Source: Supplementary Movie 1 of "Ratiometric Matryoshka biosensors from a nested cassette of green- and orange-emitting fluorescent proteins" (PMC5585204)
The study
The authors build sensors in which a stable orange reference protein (LSSmOrange) is nested inside a green reporter protein. They make calcium sensors (MatryoshCaMP6s) and ammonium transport sensors, and test them in purified form and in living cells and plants.

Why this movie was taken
It is part of a test of MatryoshCaMP6s in an intact plant. An Arabidopsis seedling (rdr6-11 silencing mutant background) expresses the sensor under the UBQ10 promoter; a lateral root is imaged in liquid medium under a cover slip. NaCl is added at 147 s (estimated final concentration 50 mM). Single panel: green channel only (500-540 nm), the calcium-reporting emission, which is brighter when cytosolic calcium rises. The orange reference is not shown. Colours are a 16-colour intensity scale in arbitrary units, from dark blue (low) to white (1500), not different markers. Each frame is an average projection of a confocal z-stack. The printed clock runs from 0 to 360 s; 84 frames, about 4.3 s apart. Scale bar 50 µm.

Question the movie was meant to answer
Does the sensor's green signal change in the root after salt is added and, if so, when, where and for how long?

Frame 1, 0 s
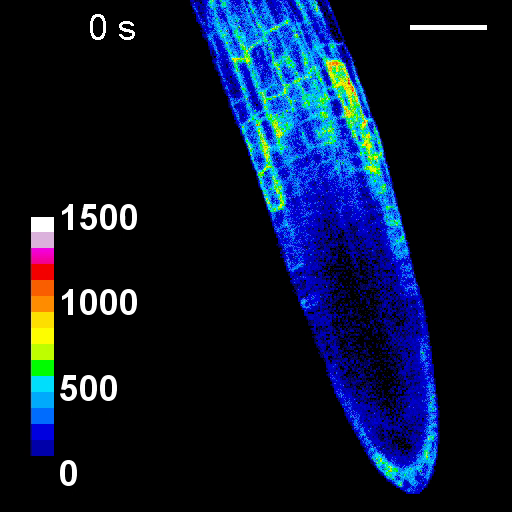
This is a growing lateral root. The cap sheathes the tip, the meristem behind it supplies new cells, and those cells then elongate in files as their vacuoles swell. Root cells normally hold cytosolic calcium near 100 nM, with pumps exporting it against far higher levels in the wall, vacuole and ER. Opening channels therefore gives a fast signal. In other Arabidopsis work, osmotic and salt stress both raise root cytosolic calcium (PMC5613247), but so can a plain control solution (PMC7503278). The experiment asks whether MatryoshCaMP6s reports a rise when NaCl arrives at 147 s.

For now the root is in its pre-salt state. Elongating cells show the sensor as thin outlines around dim interiors, as expected when a large vacuole presses the cytosol against the wall. Green brightness alone mixes sensor amount, cytosol volume and calcium, but the orange reference recorded alongside separates them. The cap apex holds by far the most sensor yet has the lowest green-to-orange ratio, about 0.5, so its moderate glow hides a low resting state. The meristem core is dark for two reasons: little detectable sensor and a ratio of only about 0.6-0.9. Elongating cells stand near 2-2.8. The brightest outer file reaches about 3.5 at its shootward end with no more sensor than its neighbours, suggesting raised resting calcium, although cytosolic pH could contribute. Each cell's change from its own baseline will be the useful measure.

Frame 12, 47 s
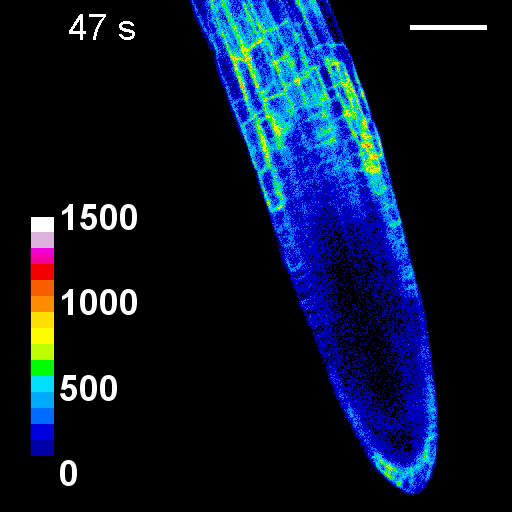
Before any salt arrives, the root's calcium signal shows no coordinated rise: the cap stays moderate and the meristem core dark. Individual cells do change, however. In the brightest outer file, the shootward cell loses about a fifth of its signal and becomes an outline around a dim interior, while shorter cells nearer the tip brighten by about a tenth. On the opposite flank, one small meristematic surface cell stands out for about the first 17 s, then fades into its neighbours.

Sensor turnover is far too slow to explain these changes. In the small cell the green-to-orange ratio falls with the green signal, from about 3 to 2, which fits pumps clearing a brief, cell-autonomous calcium rise. In the bright file the orange reference stays within about 6% while green moves in opposite directions at the two ends, and the root barely moves. A shift in depth is therefore an unlikely main cause; modest, opposite changes in calcium or pH in neighbouring cells fit better. Any salt response must exceed this uncoordinated background.

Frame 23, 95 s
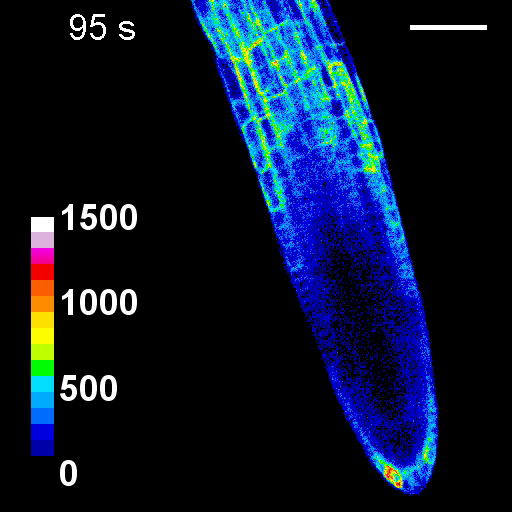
One or two neighbouring cells on one flank of the root cap raise their cytosolic calcium, still without salt. Their MatryoshCaMP6s signal climbs from about 700 units at 47 s to above 1000 by about 78 s, holds for about 8 s, then loses roughly a third of its rise by 95 s. The adjoining cap stays moderate and the meristem dark, so the event remains local and does not spread as a wave. MatryoshCaMP6s should release calcium within seconds, so a signal lasting this long suggests that entry or release offsets the pumps for tens of seconds before they begin to win.

The orange reference in these cells hardly changes while their green-to-orange ratio doubles, from about 0.6 to 1.3, so neither a focus shift nor extra sensor explains the rise. A rise in cytosolic pH could still brighten the green reporter. The trigger is unknown; pressure from the cover slip or ageing of outer cap cells are guesses.

The bright outer file loses its hottest spot near the tipward end while staying bright overall, again without a coordinated change.

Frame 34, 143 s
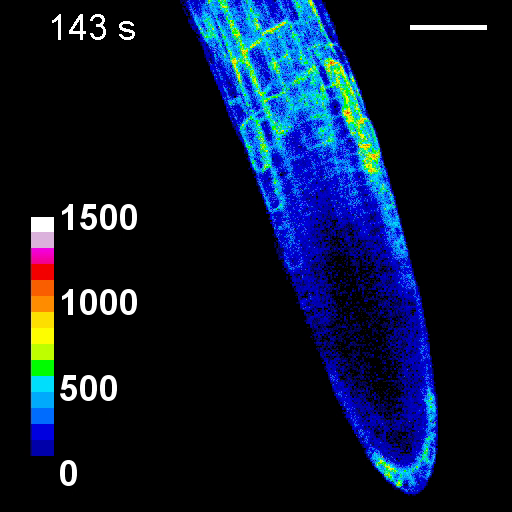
The cap cells that had raised their cytosolic calcium now largely recover before any salt arrives. Their MatryoshCaMP6s signal falls from above 1000 units mostly within about 17 s, then settles near 600-800, close to its level at 47 s, and their green-to-orange ratio returns to about 0.7. The likely cause is that entry or release slowed and pumps in the plasma membrane, ER and vacuole caught up. The whole event lasted about 40 s at half height, a local transient.

Across the elongating cells there is little coordinated change. In the last frame the bright outer file looks brighter in patches, reaching about 900-1000 units, but its orange reference rises too and its ratio increases only about 5-7%. At the same moment the shootward part of the root shifts sideways by about 3 µm while the tip barely moves, and the opposite flank's outlines dim. A slight bend or tilt, perhaps from handling the medium just before salt, therefore brings different cytosol into the stack and explains most of the change. A small touch-evoked calcium entry cannot be excluded. The steadier frames before this make the safer baseline.

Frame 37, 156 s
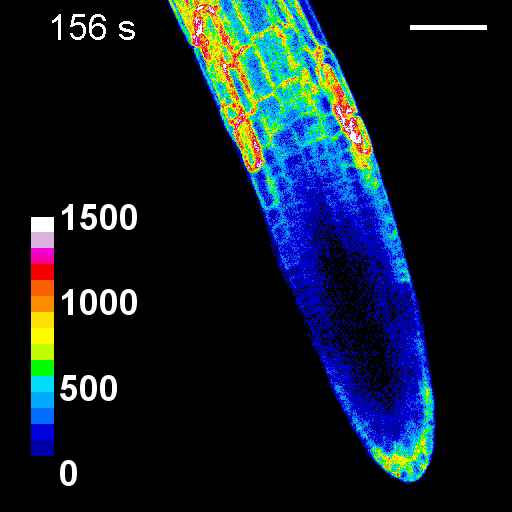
The root now mounts its calcium response to salt, led by the outer elongating cells. One flank's shootward outer cells begin to rise by 147 s, both flanks rise by 151 s, and by 156 s patches there reach 1200-1500 units. The orange reference brightens in these cells too, by about 10-50%, so sensor concentrating or moving into the stack adds to the green gain. The green-to-orange ratio still climbs about 1.5-fold, from about 2.4 to nearly 4, so the rise is not only geometry. Inner elongating cells gain less, about 2.1 to 2.6.

The first contact of salt with the surface probably opens calcium channels in the plasma membrane, perhaps with vacuolar release, faster than pumps can compensate. Position alone does not set the timing: on one flank, a strongly responding cell adjoins a tipward neighbour that has barely changed.

A second, separate focus starts in the tip. Its ratio rises first in the inner, central cap, from about 0.5 to 1.7, while the outermost cap stays near 0.6; inward seepage of salt alone would not predict this order. The meristem between the two foci stays at baseline. The tip draws about 6 µm shootward, through osmotic water loss, bending or both.

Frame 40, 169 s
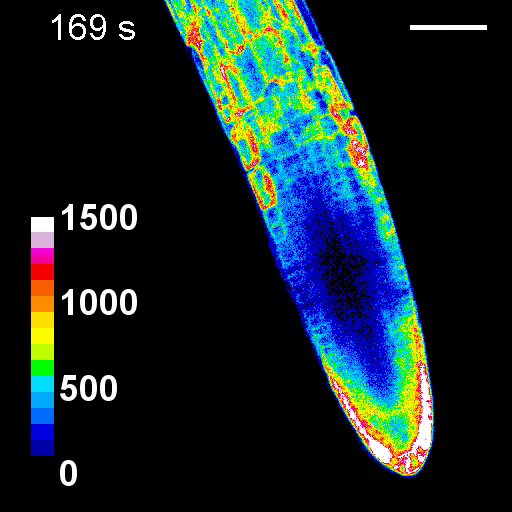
The calcium response now takes hold of the root tip as some elongating cells begin to recover. After starting in the inner cap, the rise reaches the cap's flanks by 160 s, where the green-to-orange ratio jumps from about 1 to 3.4 by 164 s on the brighter side. It then runs shootward along both flanks of the meristem at roughly 5-8 µm per second, with the core close behind. This could be cell-to-cell relay or staggered channel opening as salt spreads beneath the cover slip. Meristem margins go from a ratio below 1 to nearly 3, so low resting calcium, not only little sensor, had kept them dark.

The cap apex also passes the 1500-unit ceiling, but mainly because it is packed with sensor: its ratio reaches only about 1.3, the lowest of the responding tissue.

The shootward outer cells slip back from their peak, probably as channels close and pumps catch up. Their late tipward neighbour now reaches about 1000-1200. Outer cells on one flank also begin to part at their shared cross walls, an early sign of plasmolysis: the protoplast loses water and pulls off the wall. The tip retracts another 4 µm, consistent with that water loss.

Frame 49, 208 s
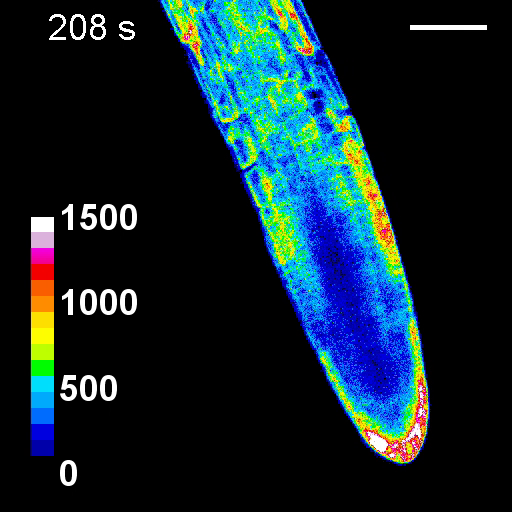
The root's calcium rise completes its spread. The fast shootward front from the tip meets a slower tipward one from the elongation zone, about 2 µm per second, in the upper meristem near 177-186 s. MatryoshCaMP6s climbs to about 1200-1500 units in outer cells of one flank and to about 800 opposite. Even the meristem core responds: it stays dim in green because it yields little sensor signal, but its green-to-orange ratio rises from below about 1.3 to roughly 3. Two fronts meeting fits cell-to-cell relay or graded sensitivity; uneven salt arrival remains possible.

Recovery follows a different order. The inner cap halves its ratio by 182 s, the cap's flank falls from about 3.4 to 2.5, and the saturated area at the tip shrinks by about two thirds. What still saturates at the apex reflects dense sensor, since its ratio is only about 1.2. The meristem flanks begin to fade by 208 s as pumps probably overtake influx.

Outer elongating cells now plasmolyse plainly: their protoplasts round off at the ends and dark gaps open between neighbours. Average salt near 50 mM would be mild for this, so the surface probably meets a stronger dose. The tip retracts about 8 µm more, and the tissue from elongation zone to tip is now about 7% shorter in projection.

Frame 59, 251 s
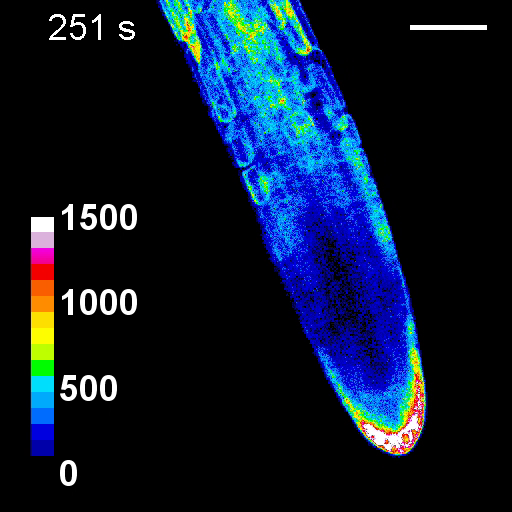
The root's salt response is now splitting in two: the meristem and its flanks clear their calcium while the cap apex slowly raises its own. MatryoshCaMP6s along the brighter meristem flank falls steadily from about 1000-1200 units to 400-600, with most of the loss by about 238 s, and the opposite flank fades to roughly 300-400. Lower down, the meristem's green-to-orange ratio falls from about 2-2.3 to 1.1-1.4, still above its pre-salt 0.6-0.9, so clearance is incomplete even where the core looks near-dark again. This fall is slower than the rise, as expected if pumps must work against residual influx.

At the apex, the saturated patches spread and fuse into an almost continuous crescent by 251 s. The orange reference there does not increase while the ratio climbs from about 1.1 to 1.5, so this is a second, slow calcium rise rather than compaction, although a pH change could contribute. Apical cap cells therefore probably admit or release calcium faster than they export it; damage is possible. Their ratio is still below the 2.4 held by the cap's brighter flank, so the crescent's brilliance owes much to abundant sensor. Gaps between plasmolysed outer cells persist, and the tip retracts about 6 µm more.

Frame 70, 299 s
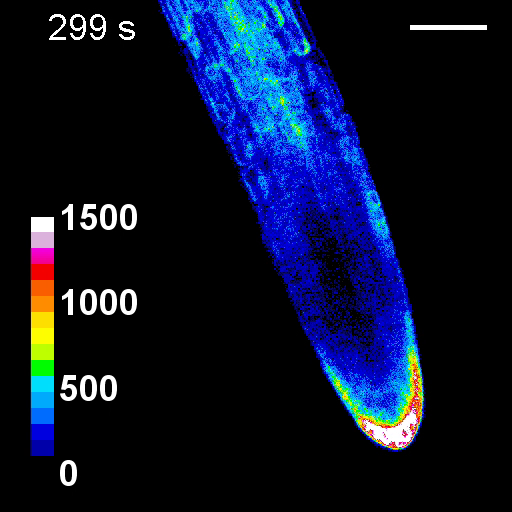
The root's salt response is now largely over in its outer tissue behind the cap. Outer elongating cells keep clearing calcium: the last bright patches of MatryoshCaMP6s, at about 800-1000 units, fall mostly by 277 s, leaving faint outlines around 300-500. The fainter meristem flank sinks toward 200. On the opposite flank, one or two cells rise modestly to about 700-800 near 269-277 s, with a matching rise in ratio, then fade: probably a small local release or entry during recovery.

The outer elongating cells have dropped below their pre-salt state. Their green-to-orange ratio, about 2-2.5 before salt, is now roughly 1.1-1.7. The orange reference falls far less, so bleaching, retraction or loss of cytosol from the focal planes cannot explain it. Calcium may have undershot its resting level, as calcium-activated pumps can cause; acidification of the cytosol, which also dims the green reporter, remains an alternative. Inner elongating tissue behaves differently, staying near 2.2-2.6, at or above its starting value.

The apical cap crescent becomes slightly more solid as its ratio climbs from about 1.5 to 1.9, so entry there still outpaces extrusion. The tip retracts only about 4 µm more, suggesting that shrinkage is slowing.

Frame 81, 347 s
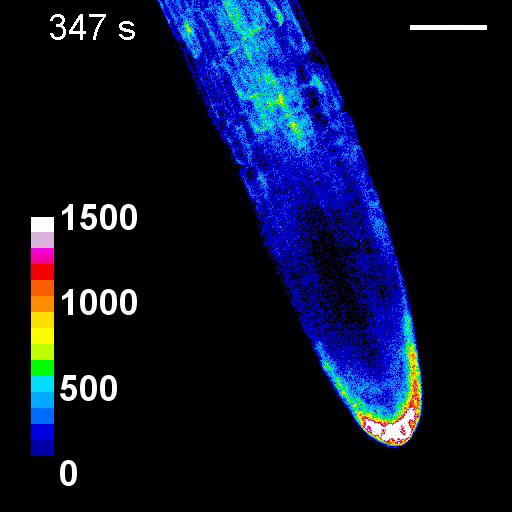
The root's response to salt is in its final, slow phase, and the cap's flank and apex are at different stages. On the brighter flank, MatryoshCaMP6s falls from patches of about 1100-1500 units to mostly 800-1100. Its orange reference is steady while the green-to-orange ratio drops from about 2.2 to 1.8, continuing a decline from its peak near 165 s. Pumps are probably outpacing a waning calcium entry there, and sensor loss from damaged cells is not needed. At the apex the saturated crescent shrinks by about a fifth, but its ratio stays near 1.9 and its reference dims slightly. Less sensor in view explains that retreat better than recovery, so apical cap cells still appear to hold a plateau, about three minutes after salt.

The last glow on the meristem's brighter flank sinks from about 500-600 to 300-400, while the core stays dark. Inner elongating tissue dips until about 320 s and then brightens slightly, with little change in its reference, hinting that calcium there is no longer falling. This contrasts with the outer elongating cells, which remain below their pre-salt ratio. The tip retracts only about 2 µm, consistent with water loss nearing its end.

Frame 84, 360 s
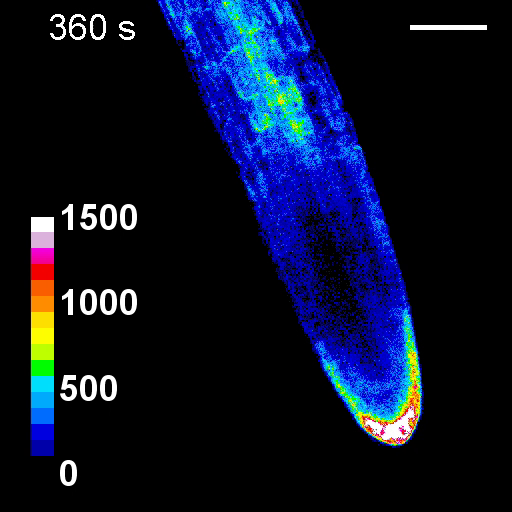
The root ends the recording with two tissues still active: the apical cap, which holds its calcium rise, and the inner elongating cells, where a small new rise is under way. The saturated MatryoshCaMP6s crescent shrinks by roughly a tenth, but its green-to-orange ratio remains about 1.8, against 0.5 before salt. Entry and extrusion there are probably nearly balanced. The cap's brighter flank keeps recovering, to about 700-1000 units and a ratio near 1.5.

The meristem core stays dark and its brighter flank near 300. Inner elongating cells become more distinct at about 400-800 units. Their orange reference changes by only about 3% while their ratio reaches about 2.5, the highest in the root, and outer cells beside them stay near 1.1-1.6. Renewed calcium entry or release is therefore likelier than a depth shift, though the rise is small. The tip moves less than 1 µm, as expected if water loss has ended.

Overall, the response began within about 5-10 s. It was mostly cleared from the outer elongating cells and meristem within two to three minutes, lingered in inner elongating tissue and outlasted the movie in the cap.

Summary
Root cells keep cytosolic calcium low by pumping it outward and into stores, so opening channels gives a fast signal. Before salt (0-143 s), MatryoshCaMP6s showed only local changes, including one cap transient that lasted about 40 s and largely recovered by 143 s. After NaCl at 147 s, outer elongating cells on both flanks brightened within about 5-10 s. A separate focus began in the inner cap at 156 s and reached the cap's flanks by 160 s. The fast shootward front from the tip and a slower tipward front from the elongation zone met in the upper meristem near 177-186 s. Even the meristem core responded, though it stayed dim because it yields little sensor signal. Pumps probably overtook calcium entry next: outer elongating cells and meristem mostly cleared by about 250-300 s. The apical cap rose again slowly from about 210 s and held its plateau to 360 s, while its flank recovered. Outer elongating cells plasmolysed from about 165 s, their protoplasts parting at the cross walls, and the tip drew shootward by about 30 µm. The tissue from elongation zone to tip became about 11% shorter in projection, probably through water loss with some bending.

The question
Yes, the green signal changes after salt. It rises by 151-156 s in outer elongating cells, saturates in the cap by 164 s, and reaches the upper meristem by 177-195 s. It lasts about two minutes in most tissue (299 s) and beyond 360 s in the cap. The orange reference recorded alongside supports a calcium response: the green-to-orange ratio rises about 1.5-fold in outer elongating cells, three- to fourfold in the meristem and cap flank, and from 0.5 to 1.3 and later 1.9 at the cap apex. Green alone misleads on where: the white apical crescent marks the most sensor, not the highest ratio. Absolute amplitude is not established, because the sensor is not calibrated here, pH can affect green, and many tissues peak at a similar ratio near 3.5-4, perhaps close to sensor saturation. No mock addition is shown, and in other root work control solution alone raised calcium (PMC7503278), so salt, osmotic and touch effects are not separated.

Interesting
First, the apical cap stays above baseline to the end, with a slow second rise after a partial first response. I am confident of the persistence, but not of its cause: sustained entry, poor extrusion, damage or pH change. Salt washout, a viability dye and a longer ratiometric recording would separate these.

Second, the response has two starting points, and the one in the tip begins in inner cap tissue rather than at the surface. My confidence in the two fronts is high, but relay or uneven salt arrival could drive them. The plasmolysis suggests a local salt dose above the estimated 50 mM. Controlled perfusion with a tracer dye, sorbitol for osmotic comparison, a mock addition, and channel blockers or relay mutants would test this.

Third, outer elongating cells end at less than half to about three quarters of their pre-salt ratio (143 versus 360 s), while inner elongating tissue ends slightly above its own and begins to rise again. Bleaching or loss of focus would dim the reference more than is seen. Confidence in the drop is high; whether it is a calcium undershoot or acidification is open. A pH sensor and calcium-pump mutants would help.

